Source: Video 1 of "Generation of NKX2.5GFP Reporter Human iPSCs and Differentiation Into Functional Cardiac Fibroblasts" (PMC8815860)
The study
The authors use CRISPR-Cas9 to place 2A-GFP after the NKX2.5 coding sequence in a human induced pluripotent stem cell line (CBiPS5), differentiate the cells towards cardiac lineages or cardiac fibroblasts, and characterise them.

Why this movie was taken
Most likely it is the optical mapping recording, cited as Supplementary Video S3. GFP-positive cells were sorted at day 11, replated, enriched by metabolic selection with lactate, and imaged at about day 30 in Tyrode solution with the calcium dye Fura-2 AM (340/380 ratio). If so, green is probably a display colour for the calcium signal, in one square panel with grey borders. The paper gives 10 to 30 frames per second and a 2.5 mm field; no clock or scale bar is printed. Unsure: by file number it could instead be Supplementary Video S1, which is cited for Clone 31 cells at day 17 of cardiac differentiation (brightfield or GFP).

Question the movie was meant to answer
Does the signal change over time across the field, and if so, where and in what pattern?

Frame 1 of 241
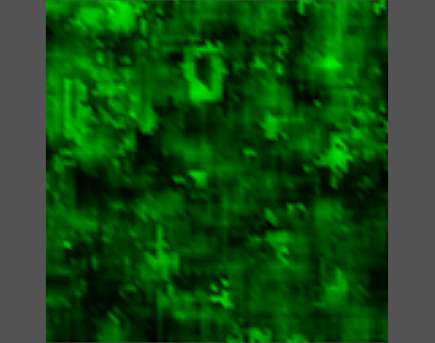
The culture is probably a sheet of human iPSC-derived cardiomyocytes, sorted for NKX2.5 expression through GFP made from the same transcript and separated by the 2A peptide. Lactate in place of glucose then favours cardiomyocytes, which can oxidise it. Cells like these usually beat without a nerve: a pacemaker region depolarises, gap junctions pass current to neighbours, and L-type calcium channels open. That entry triggers further release from the sarcoplasmic reticulum through ryanodine receptors; calcium binds troponin C and drives contraction, then SERCA and the sodium-calcium exchanger remove it. If this is the Fura-2 recording, the experiment asks whether calcium rises rhythmically and whether the cells fire as one coupled tissue.

At this moment the signal is uneven, with stronger patches, including one ring-like patch around a weak centre, scattered among weak regions and no continuous front crossing the sheet. That would fit a sheet between beats, with patchiness from uneven cell density, dye loading or resting calcium, but one frame cannot separate rest from asynchronous activity. Individual cells are not resolved, and blocky compression makes the fine shapes unreliable as cell outlines. If the signal were GFP instead, the patches would report uneven NKX2.5 expression and should stay nearly constant over seconds.

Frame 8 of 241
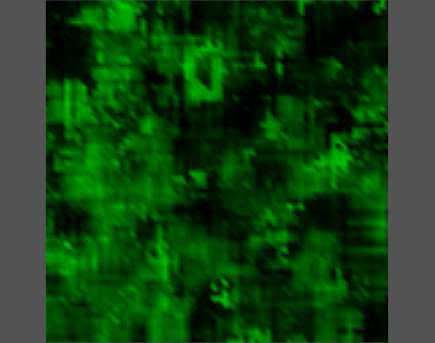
The sheet finishes one fall in calcium and begins to rise again. Averaged over the field, the signal drops by about a third to a low at frames 6 to 7 and is climbing at frame 8, so the cells were probably still clearing calcium from an activation before the movie began. Changes over a few frames argue against GFP, a stable protein, and support a calcium signal.

The low is not quite simultaneous. Cells at the lower left turn upward at about frame 3 and those at the left edge by frame 5, while cells across the top keep fading until frame 7. Excitation passing through gap junctions could do this, but the differences are small and near the bottom of the signal, where unequal clearance or noise could do the same. Calcium seems to move down from the upper left, but cells below rise in place while those above still fade, so it gives no conduction speed.

The ring and several small patches hold their place while the broader patches change. They may mark local differences in cell density or dye loading, or fine detail carried over by video compression.

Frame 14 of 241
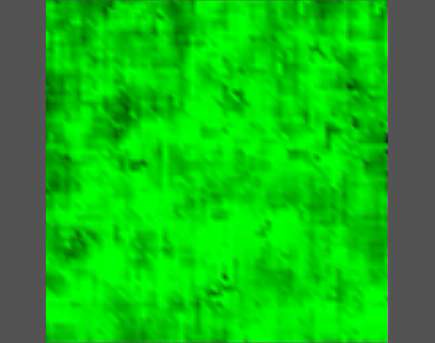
The cells now raise calcium almost together, as in one beat of a coupled sheet. The signal climbs across the whole field, gathers speed to frame 12 and slows as it nears a maximum. Regions reach half of their rise within about half a frame of one another and no front crosses them. Other human iPSC-cardiomyocyte sheets conduct at about 9 to 11 cm per second [PMC7844414]; at that speed excitation would cross 2.5 mm within a frame, so gap-junction spread could easily look simultaneous.

Calcium entry and sarcoplasmic reticulum release probably drive the rise; iPSC-derived cardiomyocytes need both [PMC3069979]. At the reported rates it lasts about 0.2 to 0.6 s, which is slow; sparse T-tubules in immature cardiomyocytes, dye buffering, temporal smoothing or altered playback could contribute.

The ring's outline disappears as its weak centre and surroundings fill in. The area gains about as much signal as the rest of the sheet, so its cells do not behave as a distinct low-amplitude group, although nearly a tenth of the field is now at the display ceiling, which hides differences.

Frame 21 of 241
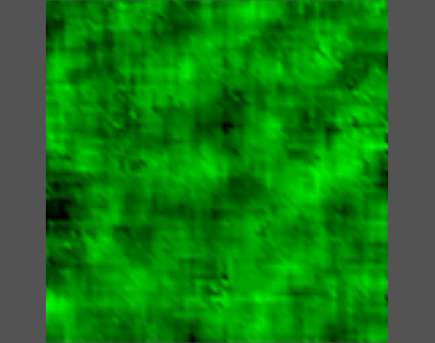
The cells reach the top of this transient at frame 15 and begin to clear calcium almost together. The signal weakens from frame 16, falls most steeply between frames 16 and 18, then declines more slowly, so that about half of the preceding rise has been reversed by now. SERCA probably returns most of the calcium to the sarcoplasmic reticulum while the sodium-calcium exchanger expels the rest, which would let troponin release calcium and the cells relax. At the reported rates, this first half of the fall takes roughly 0.2 to 0.6 s, plausible for iPSC-derived cardiomyocytes.

Recovery is not uniform. A patch in the upper left weakens while most of the sheet is still high, cells right of centre stay high longer, and those at the left edge end lowest. No ordered front links these areas, so local differences in calcium removal or action-potential duration are likelier than a travelling wave, although noise could also contribute. One transient does not yet show rhythm.

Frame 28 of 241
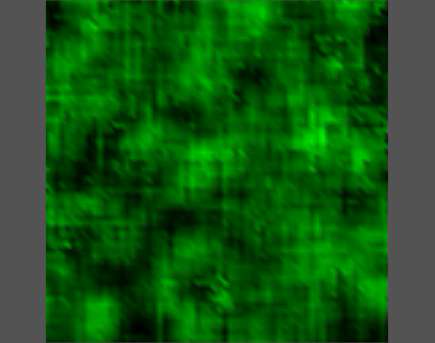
The cells continue to clear calcium, but not along a simple fast fall and slow tail. The signal eases only slightly to frame 24, then the decline quickens from frame 25 and spreads over most of the sheet. By now, about 0.4 to 1.3 s after the peak at the reported rates, the sheet still holds more calcium than it did just before the beat. Removal by SERCA and the sodium-calcium exchanger alone would usually slow as calcium falls, so the pause followed by faster loss suggests that something kept calcium up for a few frames, perhaps a long action potential with continued entry or a small second release. A shared fluctuation in the recording could imitate it.

The upper right edge is weak, while patches right of centre and at the lower right persist. The weakest spot at the left edge partly recovers as a new one deepens left of centre, so these differences are not all fixed properties of local cells; noise is a likely contributor. No front crosses the sheet and no second shared rise begins, so rhythm remains untested.

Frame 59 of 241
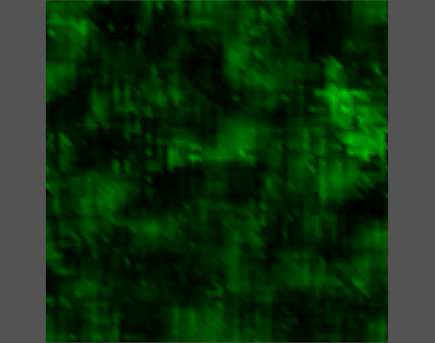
The cells complete one calcium cycle and run through most of another, the first sign that the sheet fires repeatedly. Calcium sinks almost everywhere to its lowest level so far at frame 33, then jumps across the sheet to a first high at frame 39. It stays high in two gentle humps until about frame 48, drops, pauses as a shoulder near 55, and is falling again now. A pacemaker region probably re-excites the coupled sheet, while SERCA and the sodium-calcium exchanger reset it between beats. The broad top and shoulder suggest prolonged or repeated calcium release within one beat, though shared noise could add them.

The two lows are 26 to 27 frames apart and the first peaks 24, about 22 to 75 beats per minute at the reported rates. Human iPSC-cardiomyocytes of similar age beat at about 47 per minute in other work [PMC10076390]; two transients do not establish regularity.

The highest areas shift without an ordered front. Cells near the right edge remain high now but were not in the previous trough, so their delayed recovery is not a fixed property, and noise could contribute.

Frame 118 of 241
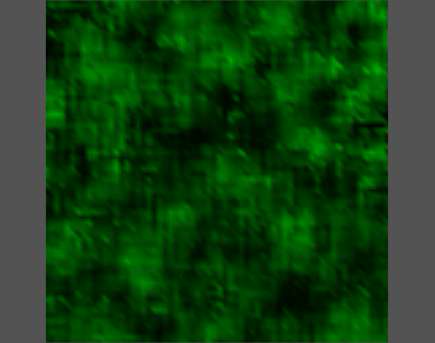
The sheet fires a further full beat and then a weaker, broken one, so whatever re-excites it, probably an intrinsic pacemaker region, remains active. Calcium reaches a low at frame 62, climbs everywhere to a strong shared peak at 76, and is cleared to another deep low at 88. These lows come 29 and 26 frames after the ones before them, which supports an approximate rhythm and shows that SERCA and the sodium-calcium exchanger keep up over these beats.

The next rise comes in three parts: a partial rise at 94, a main peak at 105 that is lower than the one at 76, and a small hump at 115, with calcium falling but not yet at a low now. The first two parts appear across most of the sheet, so local noise alone does not explain them. Incomplete activation or repeated release from the sarcoplasmic reticulum could; so could a fluctuation common to the whole recording.

Cells left of centre are already high at 98 to 101, highest at 105 and still high at 108. With no front spreading from them, a larger local transient fits better than early activation. Cells at the right edge stay high through the low at 62, then blend in by 66.

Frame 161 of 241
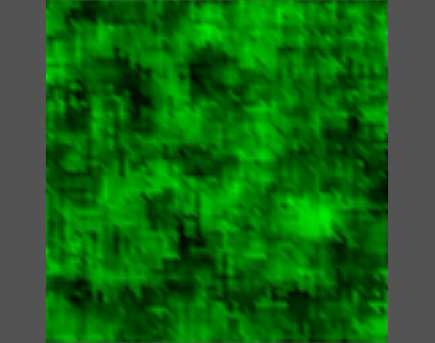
The cells clear calcium to a deep low at frame 122, rise together to a peak at 134, and then fail to return to rest before the interval ends. The low comes 34 frames after the one at 88, and every region reaches it within a frame or so, so calcium removal still worked at the start of this beat. Afterwards the tissue holds a middle to high level, with shallow dips at 137, 147 and 152 and partial recoveries near 143 and 158.

The small swings come roughly 6 to 10 frames apart, closer than the earlier beats. The sheet may be re-excited, or release more calcium, before SERCA and the sodium-calcium exchanger have restored resting calcium; a prolonged action potential would have the same effect. Baseline drift or noise shared by the dye ratio could look the same.

Cells in the lower right stand out from 141 through most of the interval, suggesting locally higher calcium or slower removal. Weak areas at the left edge deepen from 147 to 154, then largely recover. No ordered front crosses the sheet, so these local differences do not reveal a pacemaker site or conduction direction.

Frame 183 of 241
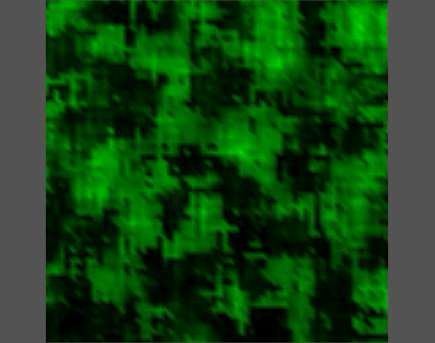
The sheet dips and fires again, but its recovery stays incomplete. Calcium falls together to a moderate low at 164 to 165, rises across most of the field to a peak at 171, then declines over 12 frames to a similar, patchy low now. Both lows are two to four times higher, averaged over the field, than the deep lows at 33, 62, 88 and 122. SERCA and the sodium-calcium exchanger are therefore clearing each rise without bringing the whole tissue back to its earlier resting signal. The dips come only 19 frames apart, so less time for removal is one explanation; a raised resting level or drift in the dye ratio remains possible.

The low now is a mosaic, with some patches nearly dark beside others still at a middle level, which would fit neighbours recovering to different degrees.

Cells on the left are higher at 168, but those on the right also started lower, so this does not show a conduction direction. Cells left of centre peak highest at 172 and stay high at 176, probably a larger local transient, as near 105. The lower-right cells that stood out earlier no longer do after 163, so slow removal is not a fixed property there.

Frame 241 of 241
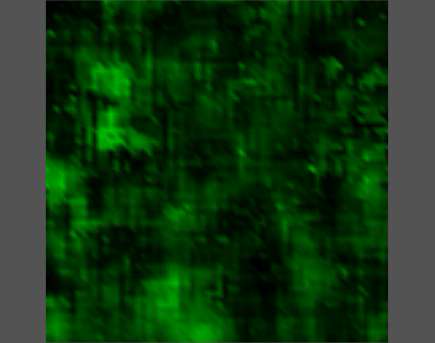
The sheet fires two strong beats and at last returns to deep rest between them. Calcium climbs to a shared peak at 193, dips partway at 199 and rises again to a second hump at 203 in every part of the field, then falls within 8 frames to the lowest level of the movie at 211. It then jumps to a peak at 219 and sinks more slowly to another low at 238.

The double hump fits a second release or a second excitation before removal is complete; because it appears everywhere, local noise is unlikely, but a fluctuation common to the whole recording is not excluded. The deep low at 211 shows that SERCA and the sodium-calcium exchanger can still clear the tissue after its long stretch above rest. The last beat shows the expected shape: at the reported rates, a rise of about 0.3 to 0.8 s and a fall of 0.6 to 1.9 s.

Recovery is uneven. Cells at the left edge weaken early, near 224, while an upper-left patch that was low at 214 and 219 stays high to the end, so slow clearance there is not fixed; noise could also contribute. The signal turns up again from 238, most at the left edge and lower left, perhaps starting another beat, but the movie ends. No front reveals a pacemaker or direction.

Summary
The paper's two other movies show a beating sheet in brightfield and GFP, matching Supplementary Video S1, so this movie is very probably the Fura-2 recording. NKX2.5-sorted human iPSC-derived cardiomyocytes raise and clear calcium together, as a coupled sheet would. Probably pacemaker cells depolarise first and gap junctions spread excitation. L-type channels and ryanodine receptors then raise calcium and SERCA lowers it, as shown in other iPSC-cardiomyocytes [PMC3069979]; the sodium-calcium exchanger expels the rest. None of these molecules is seen directly.

Main field-wide peaks occur near frames 15, 39-47, 76, 105, 134, 171, 193-203 and 219. Deep lows fall at 33, 62, 88, 122, 211 and 238, after a shallower one at 6-7. Apart from the long gap they are 26-34 frames apart, about 18-69 per minute at the reported 10 to 30 frames per second; a mean near 29 frames gives about 21-62. Similar-age cells beat near 47 per minute elsewhere [PMC10076390]. The 89-frame gap from 122 to 211 is close to three cycles, but the dips inside it (152, 165, 183, 199) are shallower and unevenly spaced.

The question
Yes, the signal changes over time, and it does so almost together across the field. Regions share most of their variation, and they usually reach a deep low within about a frame of one another. The rhythm is stronger than expected from smoothed random noise, but it is approximate. From about 125 to 205 the sheet keeps cycling without returning to its deep low. Broad strong and weak patches mostly change between beats. Small timing differences do not repeat from one part of the movie to another, so no reliable front reveals a pacemaker site or direction. At about 9 to 11 cm per second, as in other sheets [PMC7844414], excitation would cross the field in about a frame or less, so this movie could not resolve it. The movie answers "when" well and "where" as "everywhere at once". Frame rate and processing are unconfirmed, the display clips the lowest and highest values, and a lamp or ratio fluctuation shared by the whole field would also look synchronous. Contraction is not visible.

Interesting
1. The cells make two-humped transients. The dip at 199 between humps at 193 and 203 occurs in every region, and a split rise at 94 and 105 in most. A second release, early afterdepolarisation or extra excitation could do this. Confidence is moderate for the pattern and low for the cause, because recording-wide fluctuation is not excluded. Simultaneous voltage and calcium imaging, with a cell-free region as control and ryanodine-receptor or L-type channel block, would test it.

2. The cells stay above deep rest for about three cycles, then reach the lowest signal of the movie at 211. Relaxation may fail for several beats without lasting calcium overload. Confidence is moderate for the pattern and low for the cause. Calibrated ratios, paced beating and partial SERCA inhibition could separate slow clearance, closely spaced excitation and drift.

3. Late-high areas move: right edge at 59, lower right at 161, upper left at 241. The early ring does not return in later lows, so it does not mark a lasting difference in cell density. One patch left of centre stands out near both 105 and 172, so a weak fixed component is possible. Confidence is low. Beat-averaged maps and raw 340 and 380 channels would help.

